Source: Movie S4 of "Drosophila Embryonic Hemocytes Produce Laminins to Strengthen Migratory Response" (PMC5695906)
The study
The authors film hemocytes (macrophage-like blood cells) in living Drosophila embryos, to test what laminins, proteins of the extracellular matrix, do in their migration.

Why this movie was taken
At stage 15, hemocytes move locally in a random manner; the movie was used to follow this phase and to measure lamellipodia over time. Ventral views of two embryos, one above the other: control (top) and LanB1def (bottom), homozygous for a deficiency removing LanB1, the gene for the laminin β subunit. Hemocytes express GFP-Moesin (white) through the srpH-Gal4 driver. Confocal images every 30 s for 30 min, played at 10 frames per second. Scale bars 20 µm. The printed clock reads zero in both the first and last frames, so it should not be used for timing; the coloured bar is a time scale. The paper does not say what the oval outline and bands around the cells are.

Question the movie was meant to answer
How do hemocytes move, contact each other and extend lamellipodia over time in control and LanB1 mutant embryos?

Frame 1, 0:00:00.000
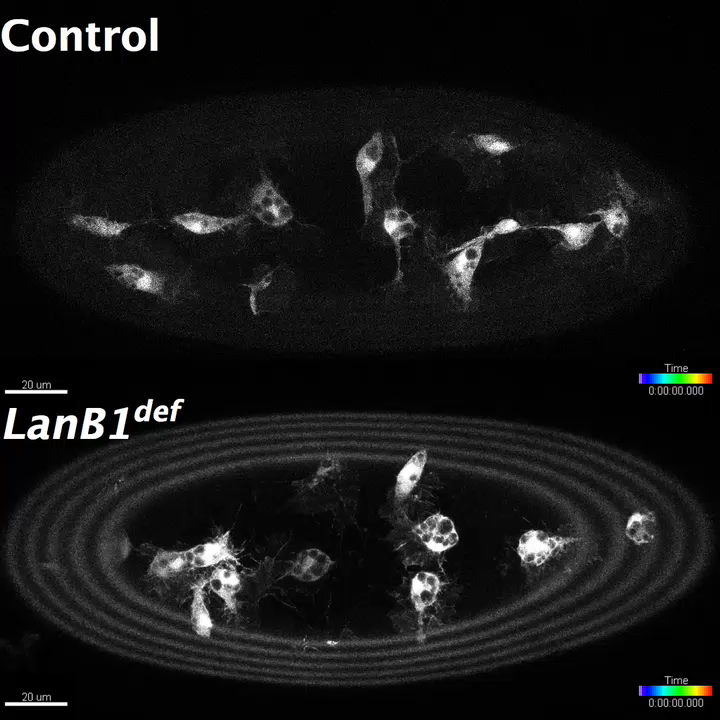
Hemocytes, the embryo's macrophages, crawl here beneath the ventral surface, where in other studies they occupy a thin space between epidermis and nerve cord. Moesin's actin-binding region carries the GFP, so the reporter outlines cortex and actin-rich protrusions. Normally actin polymerisation pushes out lamellipodia, integrins grip the matrix, and colliding cells repel one another, which spreads them out while they engulf dying cells. Drosophila has a single laminin β subunit, so losing LanB1 should prevent assembly of both laminin trimers. The experiment asks whether hemocytes without laminin can still spread, move and separate. Some maternal laminin might persist.

At the start, control hemocytes are dispersed and mostly elongated, several joined to neighbours by thin processes, with faint lamellipodia around some bodies. The mutant can still build protrusions: fine spikes and dim, thin sheets surround many cells. Yet several of its cell bodies are rounder, and a few sit tightly grouped toward one end, perhaps because adhesion or dispersal is weakened. Dark vacuoles fill many mutant cells and some controls, probably phagosomes holding apoptotic corpses. The mutant's stronger signal could reflect expression or imaging depth rather than more actin. One frame cannot show speed or repulsion.

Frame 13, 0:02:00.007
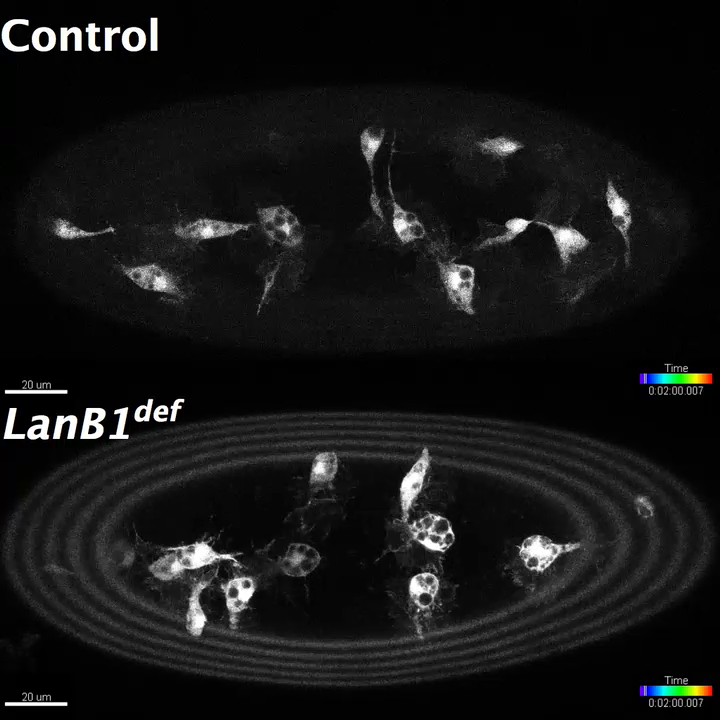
Control hemocytes are exchanging contacts as they crawl, retracting some protrusions while keeping others. The vacuolated cell near midline touches its neighbour's long process for about the first minute, then that process withdraws and a gap opens. At the far end of the chain, the last cell parts from its neighbour and lengthens, and these separations would fit contact repulsion, though chance retraction is possible. The adjacent pair in the chain stays linked by a thin bridge. The cell at the opposite end advances about 13 µm toward the embryo's tip in these two minutes, drawing out a narrow tail, probably because its rear adhesions release late.

Mutant hemocytes remain motile: one vacuolated cell slides about 6 µm out of the group, so the clustering I noted is not fixed. Most other bodies shift little while their spikes and sheets remodel, suggesting that actin turnover continues but yields less net displacement, perhaps through poorer grip. One cell appears and another fades, possibly by changing depth.

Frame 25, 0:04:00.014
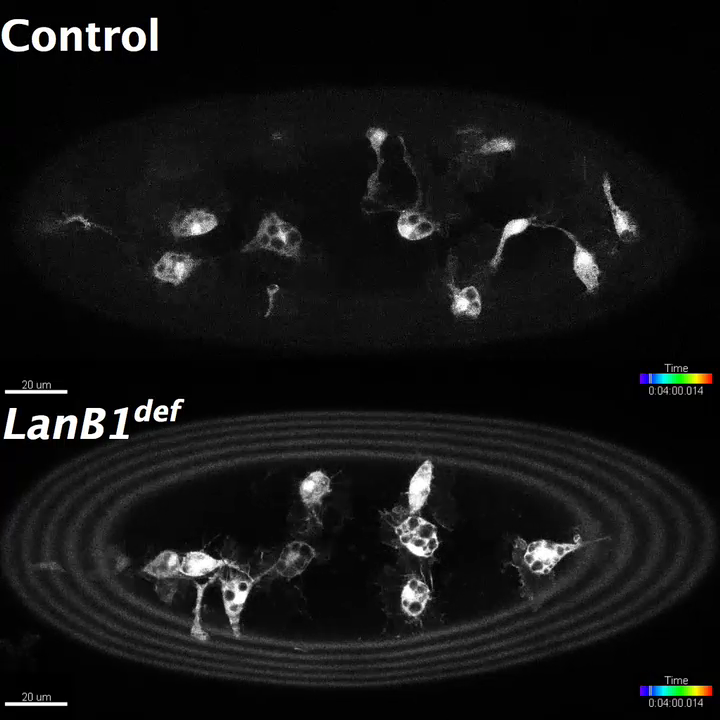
Control hemocytes are withdrawing protrusions and moving apart, turning over old actin structures while building new ones elsewhere. One cell pulls in the long process toward its vacuolated neighbour and rounds up over about 90 seconds, as contraction would do once the leading edge lets go. Another vacuolated cell loses its faint sheet toward the central cell and backs off several micrometres. In the chain, one body travels roughly 10 µm, but its bridge only stretches into a long arc, so moving away does not require breaking contact at once. The cell near the embryo's tip fades to thin threads, perhaps by changing depth.

Mutant hemocytes keep remodelling, and several bodies move about 3–6 µm, which weakens my earlier contrast in displacement. Their contacts do not clearly resolve: the spindle-shaped cell still touches its vacuolated neighbour, and two cells near the group become linked by a new process. Weak repulsion is possible, but four minutes cannot establish it.

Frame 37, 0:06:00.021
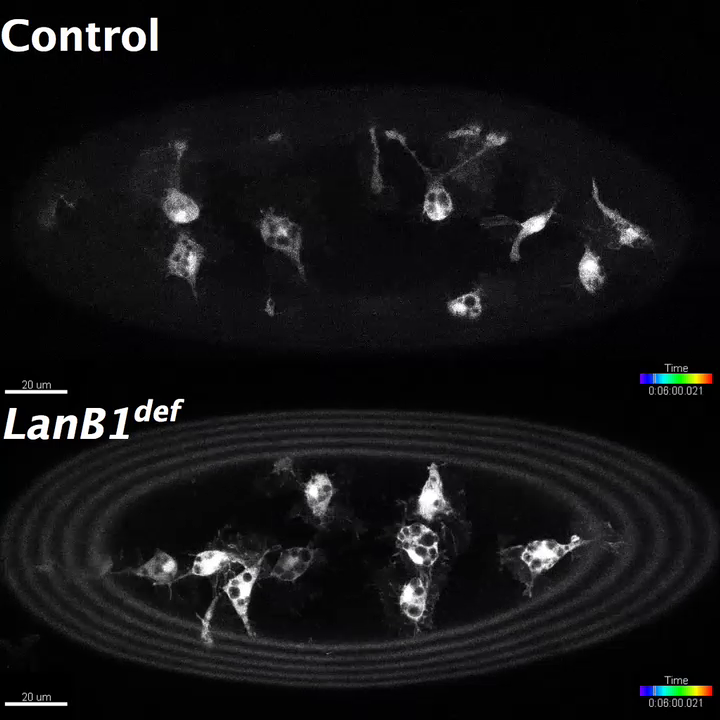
Control hemocytes are repolarising, several of them around contacts, as contact repulsion would predict. The arched bridge in the chain gives way within about 30 seconds; a thin process reaches back toward the gap at 5:00, but by 5:30 the two are clearly apart. Both partners pull back their stumps, and the spindle-shaped one grows a new fan away from its former neighbour. Near the other end, two adjacent cells send processes in opposite directions while their bodies stay about equally far apart, so protrusion reorients before any clear separation. Not every cell avoids others: the central vacuolated hemocyte moves roughly 10 µm laterally and reaches toward a lateral cell with a second process, probably making a new contact.

Mutant hemocytes can also part: two clustered bodies separate by about 6 µm but keep a thin link, softening my earlier suggestion that their contacts fail to resolve. The central column instead draws closer: fine processes link its lower two cells by 5:00, with their bodies still about 4 µm apart. One isolated cell grows a process with a small fan at its tip, so losing zygotic LanB1 does not abolish lamellipodia.

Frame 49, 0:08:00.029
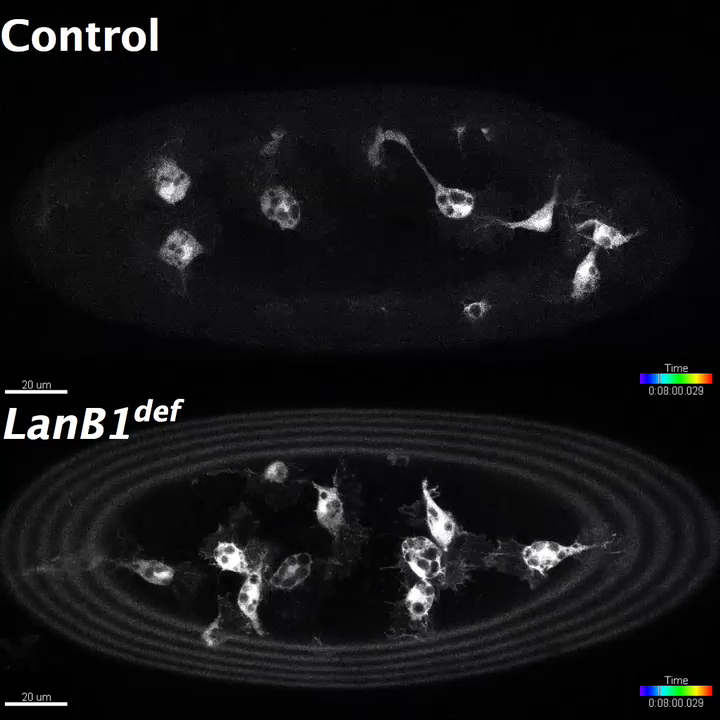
Control hemocytes complete a separation while making new contacts. The adjacent pair I described sending processes in opposite directions now moves apart: one body travels about 9 µm into its own process, widening the spacing by roughly 5 µm. Protrusion first, then displacement, supports contact repulsion, though random repolarisation could do the same. The vacuolated cell loses one lateral process but keeps the other, which joins a neighbour's process in an arch, and the spindle-shaped cell extends a thin process toward it. Near the tip, another cell withdraws its long process, slides about 8 µm and meets its neighbour within a minute; they have not yet parted.

Mutant hemocytes show mixed outcomes too. Links from the group to two of its neighbours disappear and a third thins to a faint strand, so they can release contacts, yet two core bodies stay touching. The central column compacts: its lower two bodies meet by 7:30, and its upper cell moves about 10 µm to press against the middle one. Broad, thin sheets spread beside the column and elsewhere, showing substantial lamellipodia; if laminin loss hampers dispersal here, failed actin assembly is an unlikely reason.

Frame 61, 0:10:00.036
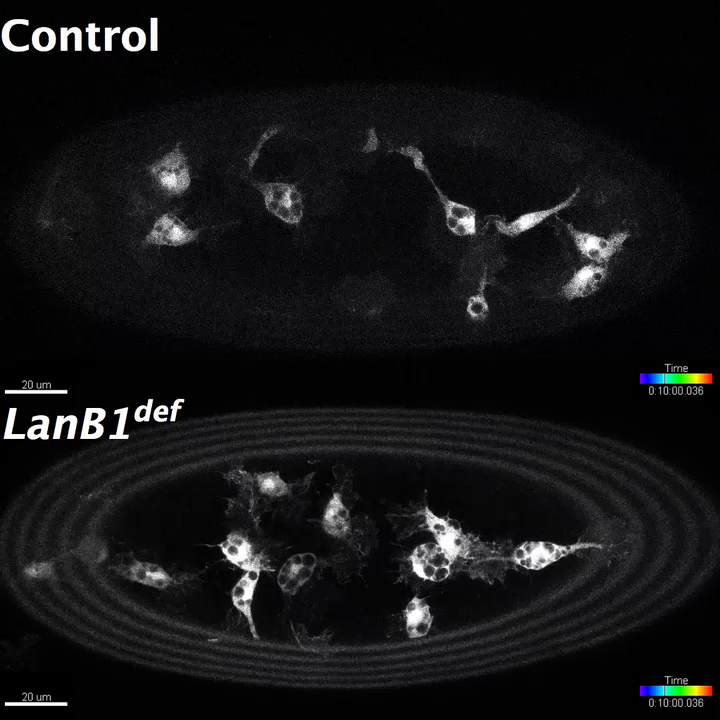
Hemocyte contacts are turning over in both genotypes. In the control, the arched process from the central vacuolated cell separates from its lateral partner and pulls back into a thickened tip, probably by actomyosin contraction. The cell body shifts about 5 µm the other way and spreads a thin sheet toward a small ring-shaped hemocyte, which raises a fine process to meet it. The spindle-shaped cell touches the same central cell while lengthening its opposite end, perhaps the start of repulsion. The pair near the tip has not parted: their bodies press closer.

In the mutant, the column's compaction was temporary and uneven. Its lowest cell detaches between about 9:00 and 9:30 and moves roughly 4–5 µm away, so laminin-deficient hemocytes can complete a separation. The upper cell instead slides against the middle one and widens their contact, while the group's two core bodies remain joined. An isolated mutant cell, compact at 8:00, spreads broad, spiky lamellipodia within two minutes, confirming rapid actin assembly.

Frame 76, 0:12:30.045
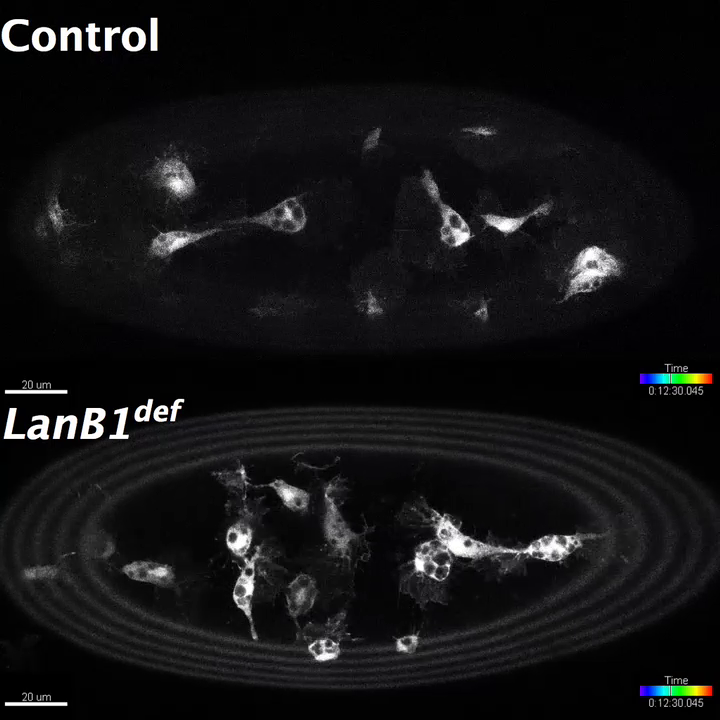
Hemocytes of both genotypes are making and breaking contacts, often without separating as cleanly as repulsion would predict. In the control, two cells near one end extend processes toward each other, meeting between about 11:30 and 12:00 and forming a long bridge. The central vacuolated cell instead loses its links to the ring-shaped cell and then the spindle-shaped one, while shortening its long process. The spindle's body had moved about 8 µm toward this contact before a gap opened, so its lengthening was not the start of repulsion, as I suggested. The pair near the tip overlaps still more, so prolonged contact is not unique to the mutant.

In the mutant, the column's upper cell stretches into a thickening bridge with a neighbour while still touching its vacuolated partner, which fans out on another side. The cell that had left the column withdraws about 10 µm more and rounds up, trailing a fine strand, probably a retraction fibre. The group's two core bodies stay joined. At the lateral edge, a spiky sheet precedes the arrival of a vacuolated body, consistent with lamellipodium-led movement, although a change in depth could contribute.

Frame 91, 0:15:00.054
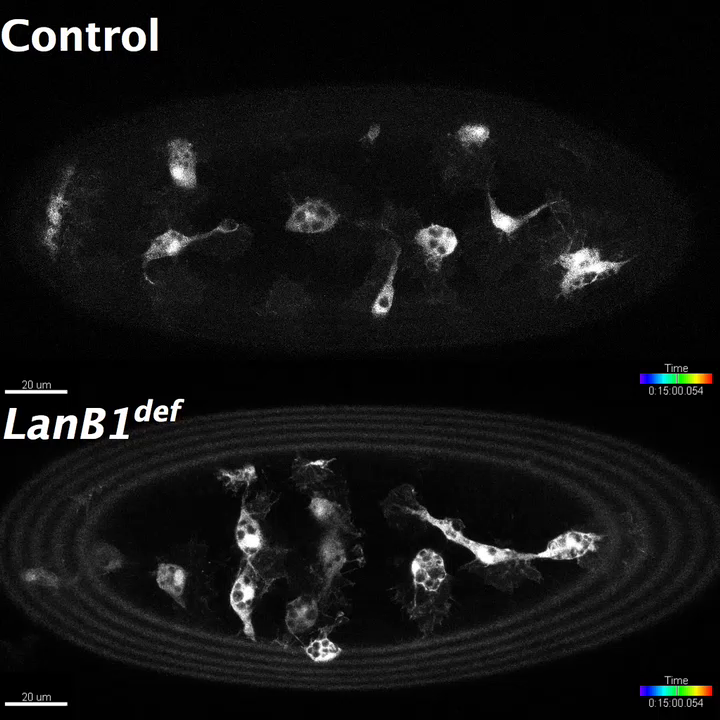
Control hemocytes show their clearest separation after contact so far. The long bridge formed around 11:30–12:00 stretches as both bodies draw back, then parts between about 13:30 and 14:00. The vacuolated partner withdraws its process; it began backing off before the break and has shifted about 7–8 µm by 15:00. Its neighbour keeps the process, now tipped with a small fan, and grows a thin tail at the opposite end, so the partners respond unequally. The central vacuolated cell loses its long process and rounds up, while a lateral cell pushes a roughly 20 µm process to its faint lamellipodium, then bends past it. The spindle-shaped cell, released from that central cell, redirects a process laterally, consistent with repolarisation. The pair near the tip still has not parted.

In the mutant, the column's upper and middle cells separate by 13:30 after about six minutes pressed together, leaving the vacuolated middle one with a large fan facing away. The upper one stays bridged to its neighbour and stretches further, with a fan at its free end, perhaps under tension. The group's core pair does not let go: the bodies draw about 7–8 µm apart but stay tied by crossing fine processes. Another cell drops a link beside them and slides about 11 µm against a dim neighbour, so contact release does not guarantee dispersal.

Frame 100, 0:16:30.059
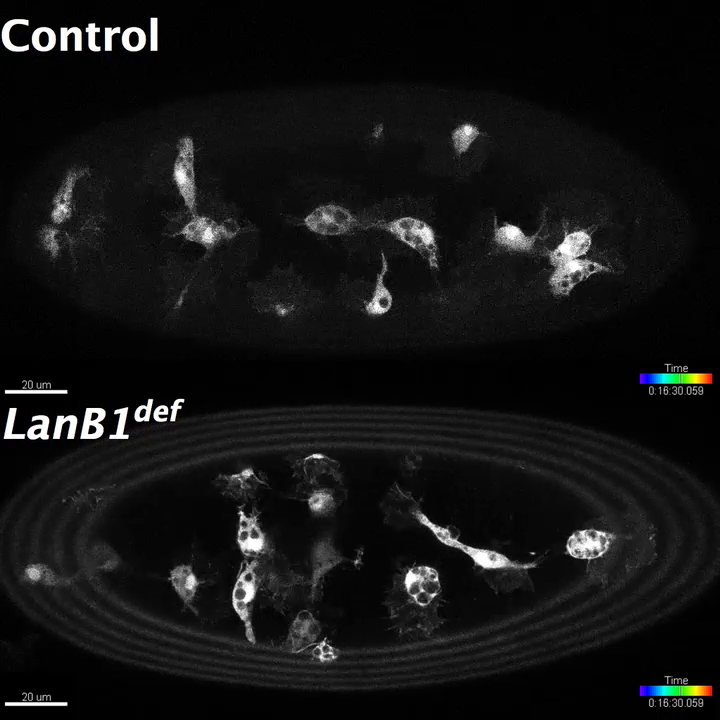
Hemocytes are thinning or releasing contacts and repolarising in both genotypes. In the mutant, the thickened bridge collapses to a fine strand between about 15:30 and 16:00. The vacuolated partner rounds up, ends about 6 µm farther off and spreads a faint lamellipodium away from its neighbour. That sequence resembles contact repulsion, and the quick rounding supports my guess that the bridge was under tension, but a tether remains, so the contact is not fully released. The other partner stays stretched, its remaining process still pointing along the old link. The column's vacuolated cell moves about 5 µm into its fan, while the group's core pair stays close, joined only by fine processes.

In the control, release does not always reverse direction. The process-bearing cell advances roughly 12 µm toward its former bridge partner as it shortens that process, and an elongating neighbour meets its side. A dark vacuole about 4 µm wide at the process's tip is drawn toward the body, possibly a newly engulfed corpse. The former partner instead continues away, and by 16:00 a thin bridge joins it to the approaching central vacuolated cell, which trails a tapered rear. The spindle-shaped cell pulls in its processes and rounds up. The tip pair's bodies become distinct but still touch.

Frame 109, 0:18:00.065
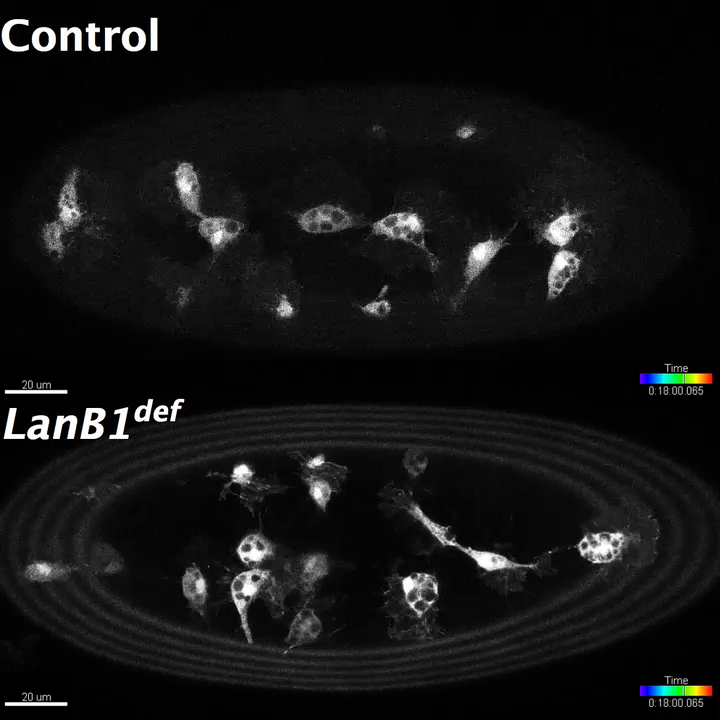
Control hemocytes are repolarising and beginning to part where contacts had lasted. The cell that had just rounded up keeps a fine process on the tip pair until 17:30, while a faint, fan-tipped process grows from its far side. By 18:00 that contact is gone, and its body has elongated and moved about 12 µm away; a fine process still trails behind. Contact, protrusion on the far side, then displacement is the order contact repulsion predicts. The tip pair itself is now separated by a narrow gap, so prolonged control contacts can also resolve. The central vacuolated cell, however, keeps its thin bridge.

In the mutant, the vacuolated former bridge partner moves another 4–5 µm into its lamellipodium while its strand to the stretched cell lengthens into a fine, beaded tether, so moving away does not require complete release. In the group's core pair, the upper cell loses its stretched shape and rounds up. The strands between the two are no longer visible by 18:00, yet their bodies lie only 2–3 µm apart, closer than at 15:00, so losing these links brings no retreat.

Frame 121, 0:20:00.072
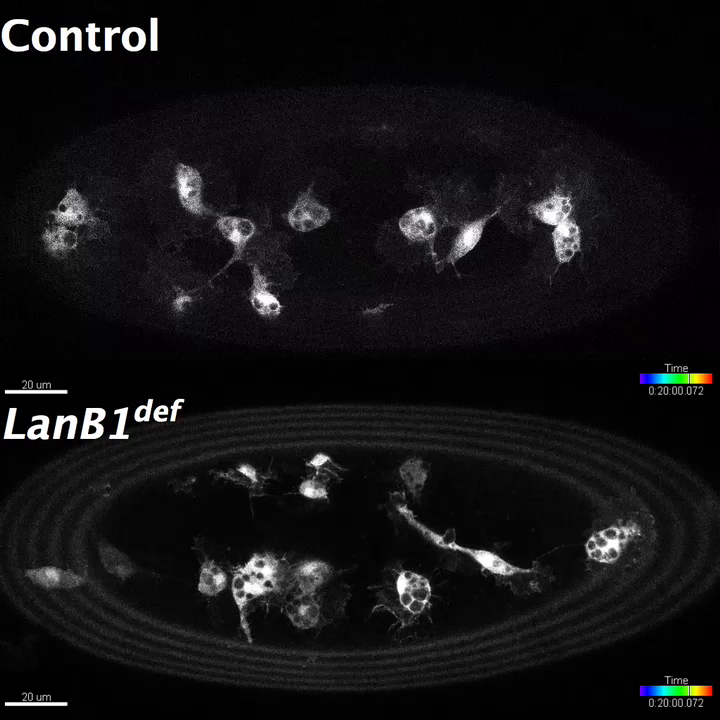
Control hemocytes produce one of their clearest repulsion-like responses so far. The thin bridge between the central vacuolated cell and its partner is almost gone by 18:30. Both bodies then shift about 4–6 µm apart, and the partner rounds up. Mutual retreat after release is what contact repulsion predicts, and more than elastic recoil alone should give, since it continues after the break. The retreat brings the central cell's trailing process up to the spindle-shaped cell, which has withdrawn its fan-tipped process and slid about 7 µm on a new heading, nearly at right angles to its last run, with a fresh process growing at the other end. The parting I reported in the tip pair was temporary: the two touch again by 19:00 and press closer, so release does not ensure dispersal in controls either.

In the mutant, the group's core pair collapses into a mass whose boundary is hard to see, perhaps by overlapping in depth. A lateral cell moves about 6 µm toward them and a dim one also draws in, so this group compacts. The stretched cell barely shortens, and its tether, dim around 19:00, still spans the gap at 20:00.

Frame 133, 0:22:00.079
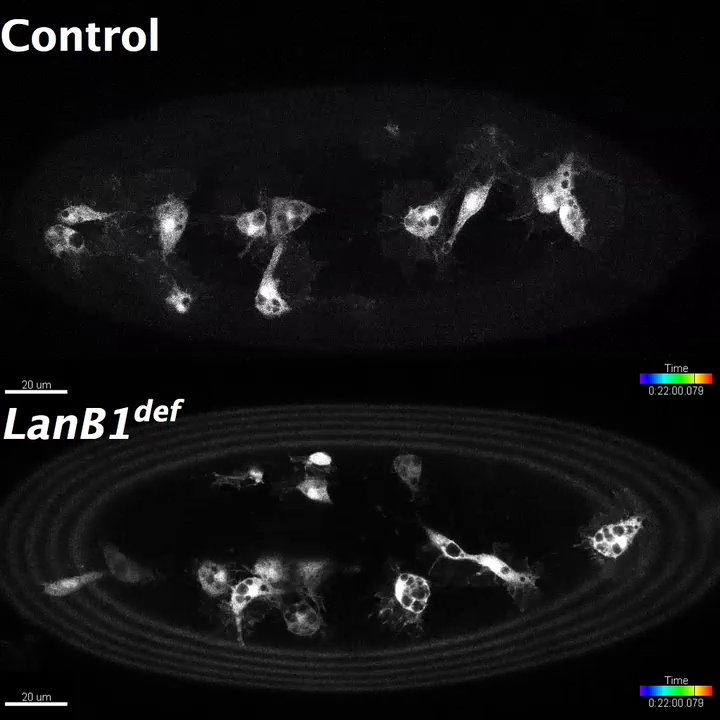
Control hemocytes are repolarising, but release from one contact can lead straight into another. The partner that parted from the central vacuolated cell keeps retreating, about 6 µm more, until by 21:30 it meets the process-bearing hemocyte, which has also moved toward it. That cell then withdraws its long process, while a third extends a thick arm toward the new contact. The elongated neighbour lets go by 20:30 and crawls steadily about 13 µm away, a clear dispersal after release. The spindle-shaped cell spreads a faint fan away from the central cell but keeps a thin rear contact.

In the mutant, the tether to the stretched cell is lost between 20:30 and 21:00, completing that separation about five minutes after the thick bridge collapsed. The stretched cell now does shorten, by about a fifth, mostly at its opposite end, suggesting that contraction outlasts adhesion there; loss of the tether may have helped. A dark vacuole that had bulged from its flank since about 14:00 now sits within the shortening arm, probably a phagosome. The compact group's merged cells resolve again yet remain touching, so overlap in depth, rather than fusion, explains the lost boundary.

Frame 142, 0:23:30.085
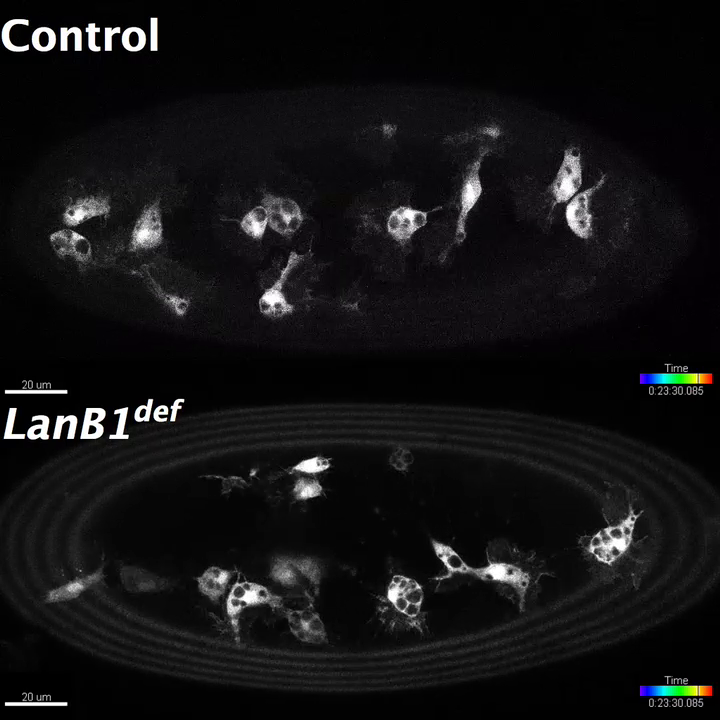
Control hemocytes are releasing recent contacts and steering protrusions elsewhere. The thick arm lets go of the two-cell contact; after 23:00 its tip forks and bends aside, while the same side of the embryo gains a faint fan-tipped process. The two touching cells stay together, though the partner loses its pointed end and rounds up. The cell that had crawled away advances another 8 µm or so, showing persistence beyond release, and a small lateral hemocyte extends a process of about 15 µm. The central vacuolated cell backs off roughly 5–6 µm but points a process at the spindle-shaped cell. The tip pair regains a sharp cleft by 23:30; earlier re-contact cautions against calling this dispersal.

In the mutant, the stretched cell gathers into two vacuole-bearing lobes joined by a narrow neck. Its projected area, about 155 µm², is close to what it was when fully stretched at 16:00 (about 147 µm²), so these are probably lobes of one cell rather than two cells. The far lobe puts out side processes and the near one spreads a thin lamellipodium, so contraction has given way to protrusion. Near the other end, a dim cell shifts about 6 µm from its neighbour, opening a gap.

